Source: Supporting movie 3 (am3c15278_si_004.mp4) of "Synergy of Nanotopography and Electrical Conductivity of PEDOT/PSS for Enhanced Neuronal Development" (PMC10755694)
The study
The authors make a conductive polymer film (PEDOT/PSS, about 50 nm thick) on gold-coated polycarbonate from a compact disk, which carries parallel grooves (pitch 1.5 µm before coating). They culture mouse Neuro2a (N2A) neuroblastoma cells on it, induce neuronal differentiation with low serum and retinoic acid, and test how surface pattern, polymer and electrical stimulation affect neurites.

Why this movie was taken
It is one of three movies of living N2A cells on the grooved PEDOT/PSS film (NanoPEDOT), following growing neurites and their tips. Single greyscale panel; no fluorescent marker is mentioned and the view looks like transmitted light. Fine parallel diagonal lines are probably the grooves. Day of culture, frame interval, duration and scale bar are not given for this movie; no electrical stimulation is mentioned for it.

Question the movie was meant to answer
How do neurites of neighbouring cells behave over time on the grooved film, relative to the groove direction and to each other?

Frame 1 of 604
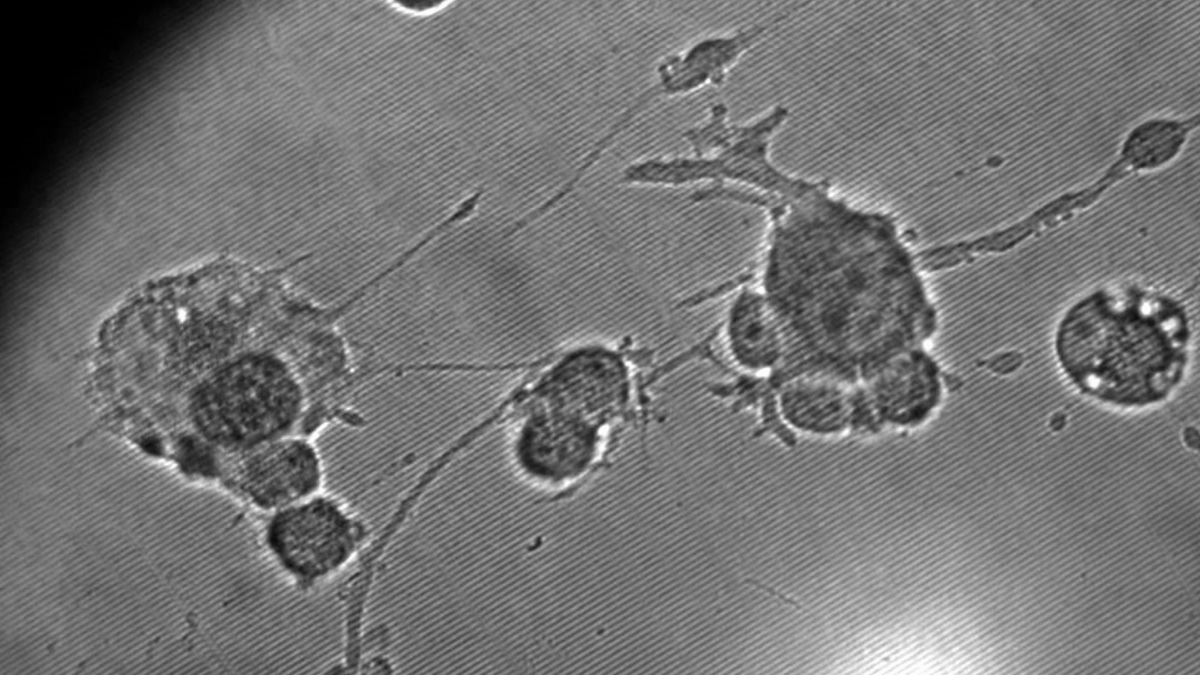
These are N2A neuroblastoma cells being pushed toward a neuronal fate: low serum and retinoic acid slow proliferation and favour neurite outgrowth. In neurites generally, microtubules support the shaft while an actin-rich growth cone at the tip extends filopodia, grips the substrate through adhesions and pulls. Grooves can bias this search by confining adhesions and favouring protrusions that lie along the ridges. The film asks whether tips here follow the grooves, or instead turn toward, touch and hold onto neighbouring cells.

Differentiation is already under way but uneven. Several cells sit in tight clusters beside two very large, spread cells, while one rounded, vacuolated cell nearby has no neurite and may be unhealthy. The large central cell carries a broad, branched process and, on its opposite side, a thicker neurite reaching a swelling or small cell body. The spread cell at the left has a slender neurite ending in a small, spindle-shaped tip, probably a growth cone. Another long neurite enters from outside the view and curves up to the cell pair.

The longer neurites already follow the grooves loosely: measured end to end, the left cell's neurite, the upper spindle cell's, the thick one and the long one all lie within about 5 to 20° of them, though they curve. Short contacts are mixed. The strand from the pair to the central cluster is nearly parallel to the grooves, but a fine process from beside the pair to the left spread cell is about 30° off, and a faint strand between the central cell's side branch and the spindle cell's neurite cuts across. One frame cannot show whether they touch, advance or retract.

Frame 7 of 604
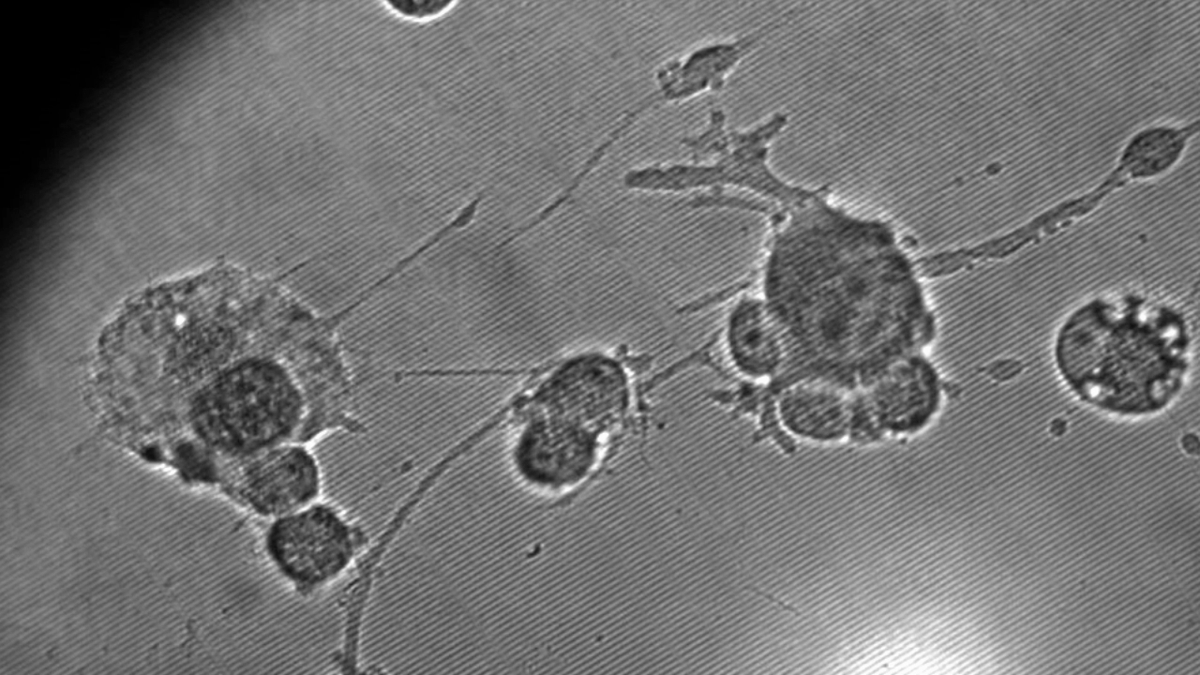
The network is holding its shape over this very short interval. Cells and grooves all move together by a small step, so the stage or view shifted and no cell migrated. The upper spindle cell's neurite keeps the gentle curve it had at the start and its end stays in the gap above the left spread cell, so neither slack nor a new pull shows. A curved course between its ends suggests that adhesions along the shaft, not only the ends, hold it in place.

The fine process reaching from the pair toward the left spread cell is hard to follow beyond its small bead. A withdrawn filopodium would look like this, but so would a slight change of focus.

The left cell's spindle-shaped tip and the thick neurite show no clear growth, and the vacuolated cell keeps the same pattern of vacuoles and still has no neurite. This stillness tells us that outgrowth and remodelling are slow compared with the step between these images.

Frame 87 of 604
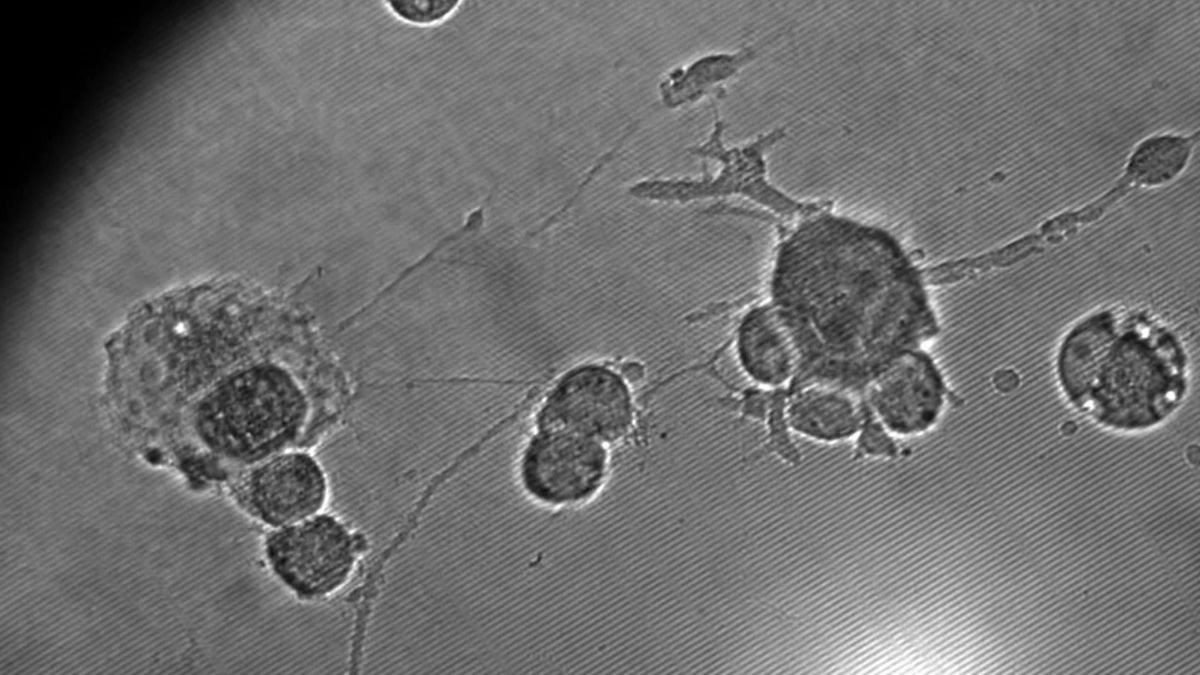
The neurites remain anchored with little net advance, while remodelling is concentrated at cell edges and possible contacts. The central cell draws in the broad sheet at the base of its branched process, so the branch now leaves through a narrower stalk, while its upward twig gains a fine strand toward the spindle cell's soma, probably a filopodium making contact. Both changes fit actin turnover that withdraws spread edge in one place and probes in another.

The left cell's growth cone has condensed from a spindle into a compact knob with a faint filament ahead. Its position relative to the cells is nearly unchanged, so it has probably paused, gathering in its actin-rich edge while keeping a filopodium out. The fine process from the pair can again be traced past its bead to the left spread cell's margin. It may have re-extended or only returned to focus; visible overlap does not prove adhesion.

The thick neurite thickens midway into a beaded swelling, probably cytoplasm collecting there. A cell at the bottom of the central cluster has spread a small triangular foot, and the pair has formed a rounded edge protrusion, possibly a bleb or ruffle. Local cortical activity therefore continues without groove-directed elongation.

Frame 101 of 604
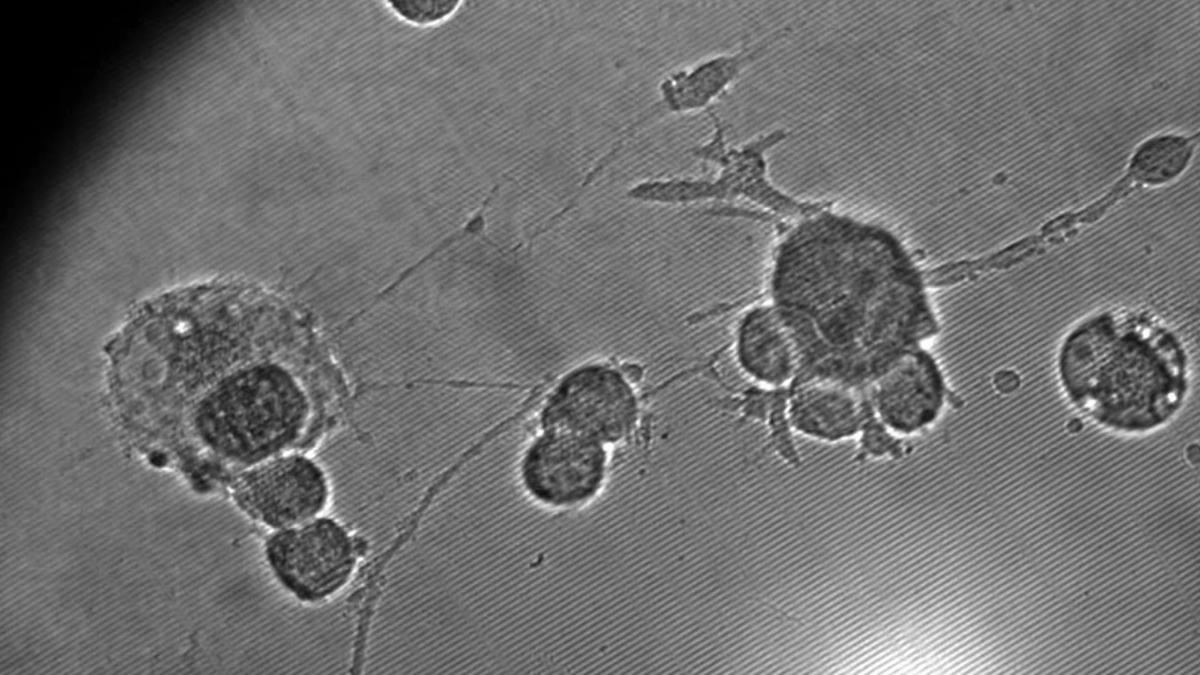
The left spread cell and its growth cone are probing more actively, while the main neurites keep their routes. The growth cone remains a compact knob in place, but its leading filament can be followed farther and a faint second process now points toward the near end of the upper neurite. Actin polymerisation in filopodia could extend such probes without moving the neurite shaft; contact is not established. Short processes also stand out along the cell's margin, including one on the side facing the cell pair, though sharper focus there may exaggerate their growth.

The small cell attached below has changed from nearly round to broader and more angular, stretching toward the spread cell. Spreading or a pull through their contact could explain this.

The pair's fine process still reaches the spread cell's margin, making a maintained attachment more plausible. The triangular foot below the central cluster has become more ragged, consistent with continued edge remodelling.

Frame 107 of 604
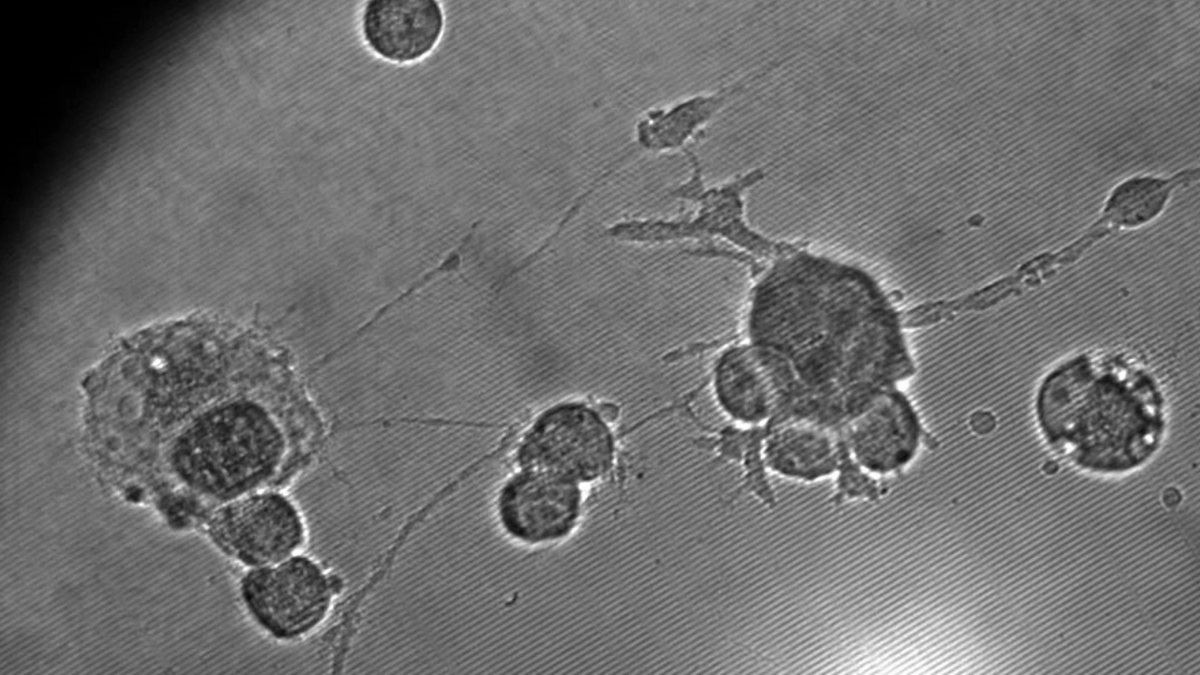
The network is holding its shape. The whole field, grooves included, jumps together late in this interval, so the stage or view moved and no cell migrated. Relative to one another, the cell bodies, the left cell's growth cone and the pair's fine process keep their places. The growth cone stays a compact knob with its leading filament out, as expected of a paused tip held by adhesions. Its faint second process still reached toward the upper neurite just before the jump; afterwards only the stretch nearest the knob can be followed. Focus softens at the same moment, so this does not show withdrawal. The strand from the central cell's upward twig to the spindle cell's soma remains in view.

More of the central cell's thick neurite has come into view, and a process clearly continues beyond its swelling. The swelling is therefore probably the body of a bipolar cell, or a large varicosity, within a longer chain that curves but lies close to the groove direction overall. The cell at the upper edge, now almost fully in view, is round with no visible neurite, another sign that differentiation is uneven.

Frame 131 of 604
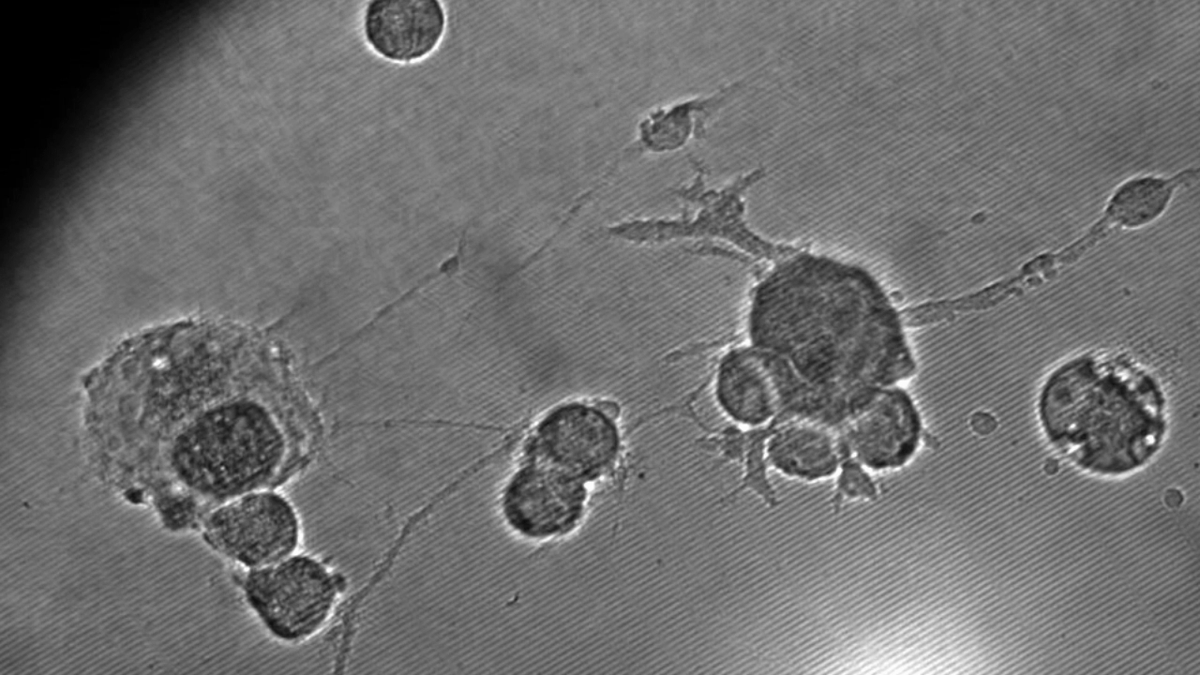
The upper spindle-shaped cell is drawing itself in. Over the interval its tapered body shortens into a compact, rounder soma, and the broad base of the process on its far side thins to a narrow strand. Actomyosin contraction after some adhesions let go would do this, though cytoplasm flowing back into the soma could look similar. The neurite on its opposite side keeps its course toward the gap, so the cell has changed shape without visibly losing that anchorage.

The left cell's growth cone still does not advance, but its leading filament now stands more upright, as if the filopodium had swung or been replaced. A spike on that cell's upper margin is also clearer.

The pair has edged slightly toward the central cluster, while the bead on its fine process stays put and the process still reaches the left cell. This favours a real attachment there or to the film. One foot below the central cluster has narrowed to a stalk, indicating partial edge withdrawal.

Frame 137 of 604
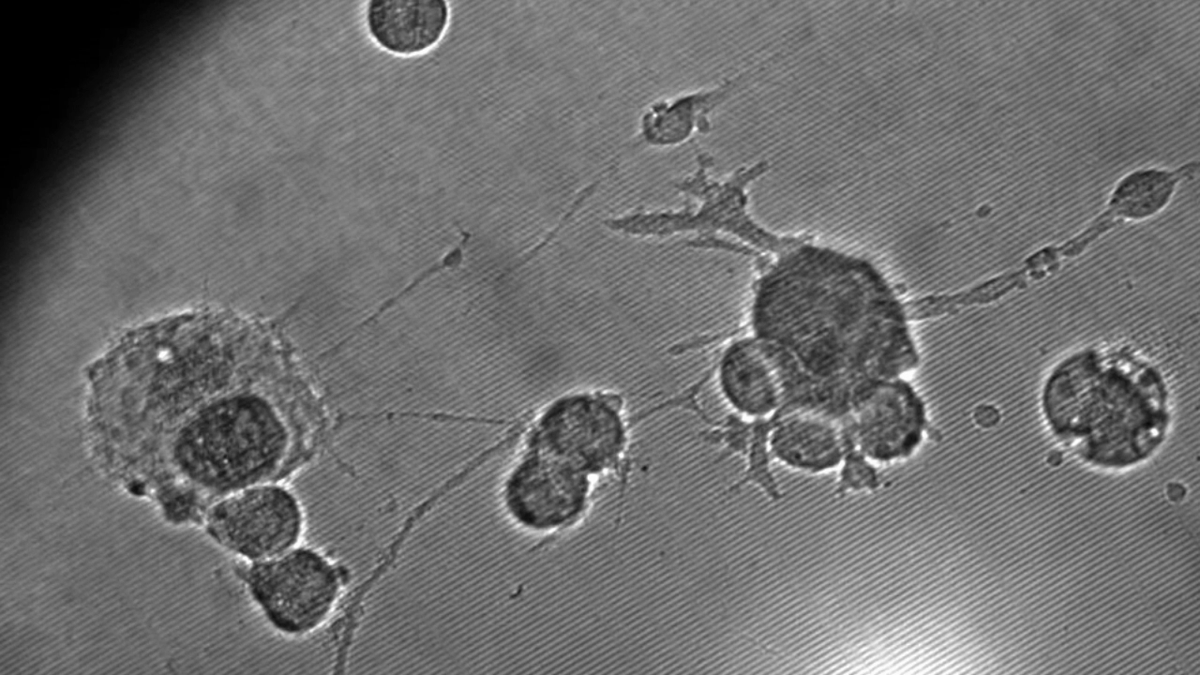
The network is holding still: cell bodies, neurite routes and the feet below the central cluster keep their places relative to one another. Late in the interval the view jumps slightly and the focus moves closer to the grooves, so sharper processes here do not mean new growth.

The refocus does clarify the link between neighbours. A fine strand from the cell pair can be followed across the gap to a small forked web beside the leftmost cell of the central cluster. Its nearly straight course fits a process held under light tension between anchored ends, although overlap alone cannot prove adhesion. With the process reaching the left spread cell, the pair probably bridges both neighbours.

The left cell's growth cone remains a paused knob. Its leading filament now shows a bent tip, which could be a filopodium flexing or simply detail brought into focus, so last interval's apparent swing should also be read cautiously.

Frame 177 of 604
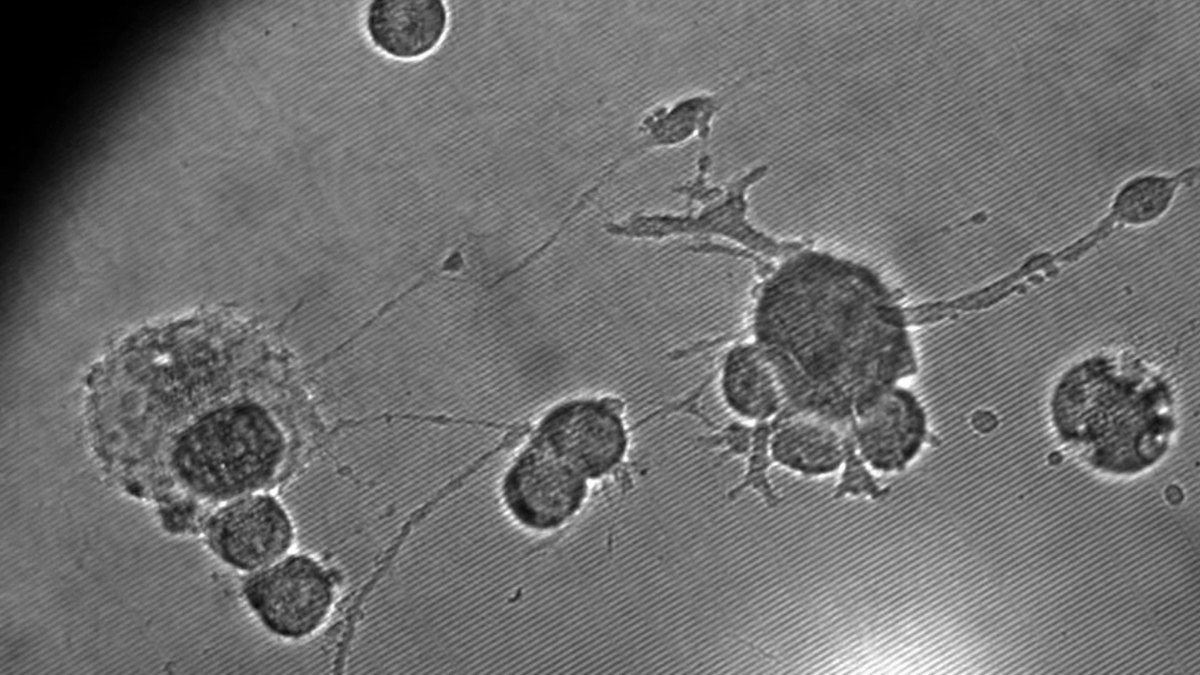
The upper spindle cell is beginning to re-elongate while keeping its links, so its rounding was at least partly reversible. Its neurite can now be traced from the soma across the gap to an end closer to the left cell's growth cone. Slow tip advance would explain this, but sharper focus on the film may reveal a stretch that was already there; the two tips do not visibly meet.

The central cell is strengthening its contacts with this neighbour. Its upward twig, earlier joined to the spindle cell's soma only by a thin strand, thickens along that line, as a filopodium does when it is stabilised and cytoplasm enters it. The tip of its long side branch is also joined to the spindle cell's neurite by a fine strand, clearer than before. Both run across the grooves.

The left growth cone stays in place as a compact knob, and its leading filament is no longer clear, suggesting filopodial withdrawal or loss of focus. The pair's process now arches near the left spread cell, probably reflecting lower tension or a shifted anchorage. The small cell below that spread cell has rounded up, reversing its earlier stretch, while one foot beneath the central cluster splays into several points, as expected of renewed edge protrusion.

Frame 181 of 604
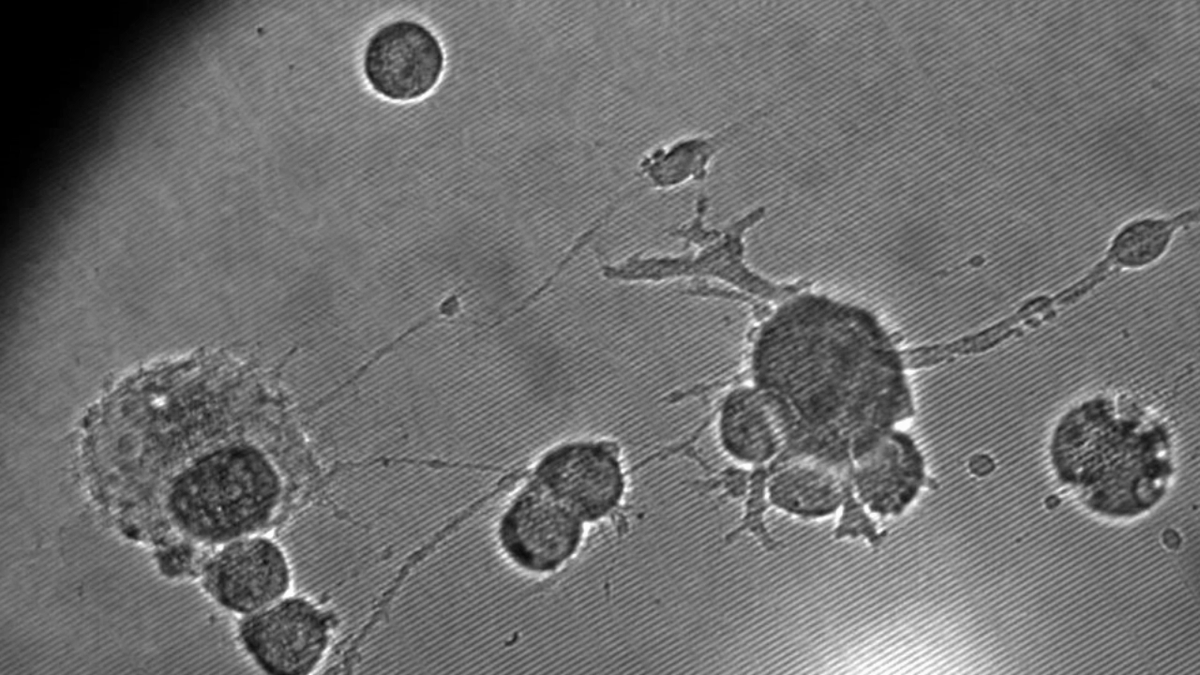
The network is holding its shape. All the cells and grooves move together, so the stage or view shifted and no cell migrated. Relative to their neighbours, the cell bodies, the branched process of the central cell and the feet below its cluster keep their places, as expected of cells held by stable adhesions over a short interval.

The pair's process keeps its arch near the left spread cell and still runs through its bead to that cell's margin. Neither regained tension nor detachment shows over so short a time, so the arch is a lasting shape and not a passing flicker.

The left cell's growth cone remains a paused knob, and the upper neurite still ends beside it without visibly meeting it. The central cell keeps both of its reaches toward the spindle cell: the thickened upward branch below the soma, and the fine strand from its side branch to the neurite. A small gap at the soma is hard to resolve, so that contact remains unproven.

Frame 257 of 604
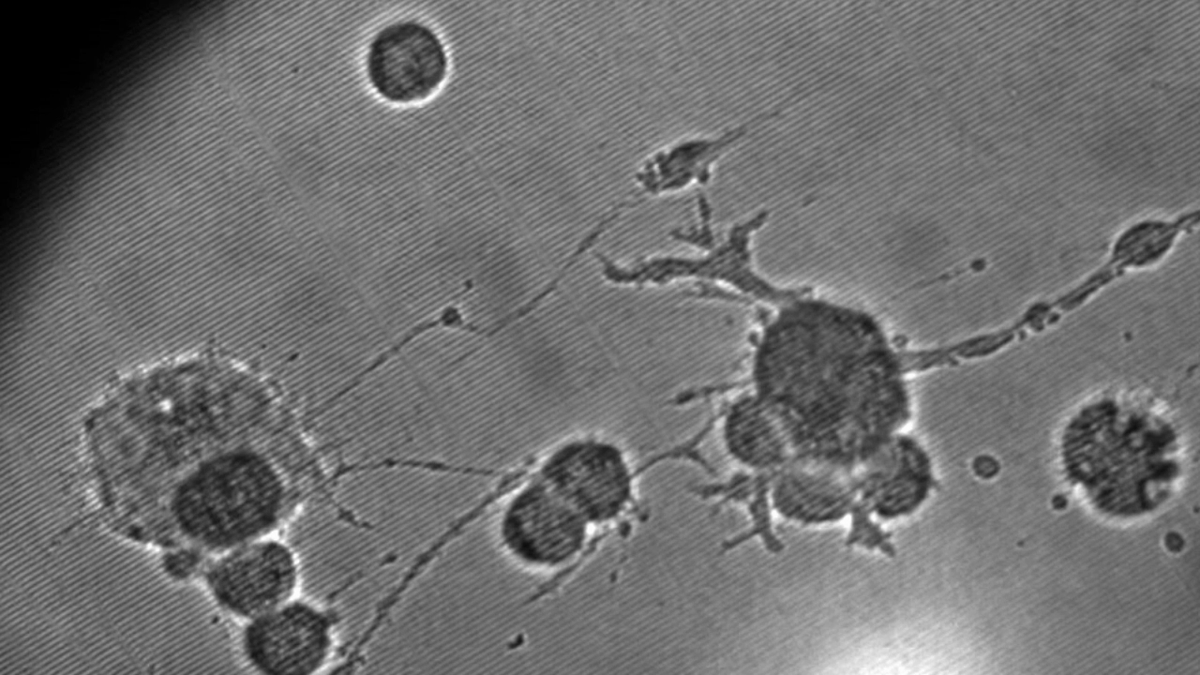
The network is keeping its links, and two tips that seemed merely to pass each other now look joined. The upper neurite bends to the left cell's growth cone through a short strand that appears early in the interval and persists. It follows much the same path as the faint probe seen earlier from the knob, which makes a filopodial origin plausible. This revises my reading that they do not meet. The refocus at the same time may have revealed an existing contact, and adhesion is unproven. A growth cone that meets a neighbour's neurite often stalls and adheres, which would fit this knob's long pause.

The central cell's upward branch has become a stout finger pointing at the spindle cell's soma, and its side branch keeps a short hooked strand toward that cell's neurite. The spindle cell is tapering again, its far process broadening at the base and running along the grooves. Thin processes below the pair and at the left cell's outer margin take a similar direction, though focus exaggerates their growth. The contacts between cells instead turn away from that direction.

On the central cell's thick neurite, an elongated, beaded swelling gathers late into one compact varicosity, probably by redistribution of cytoplasm or cargo. The pair's process stays arched near the left cell and in place.

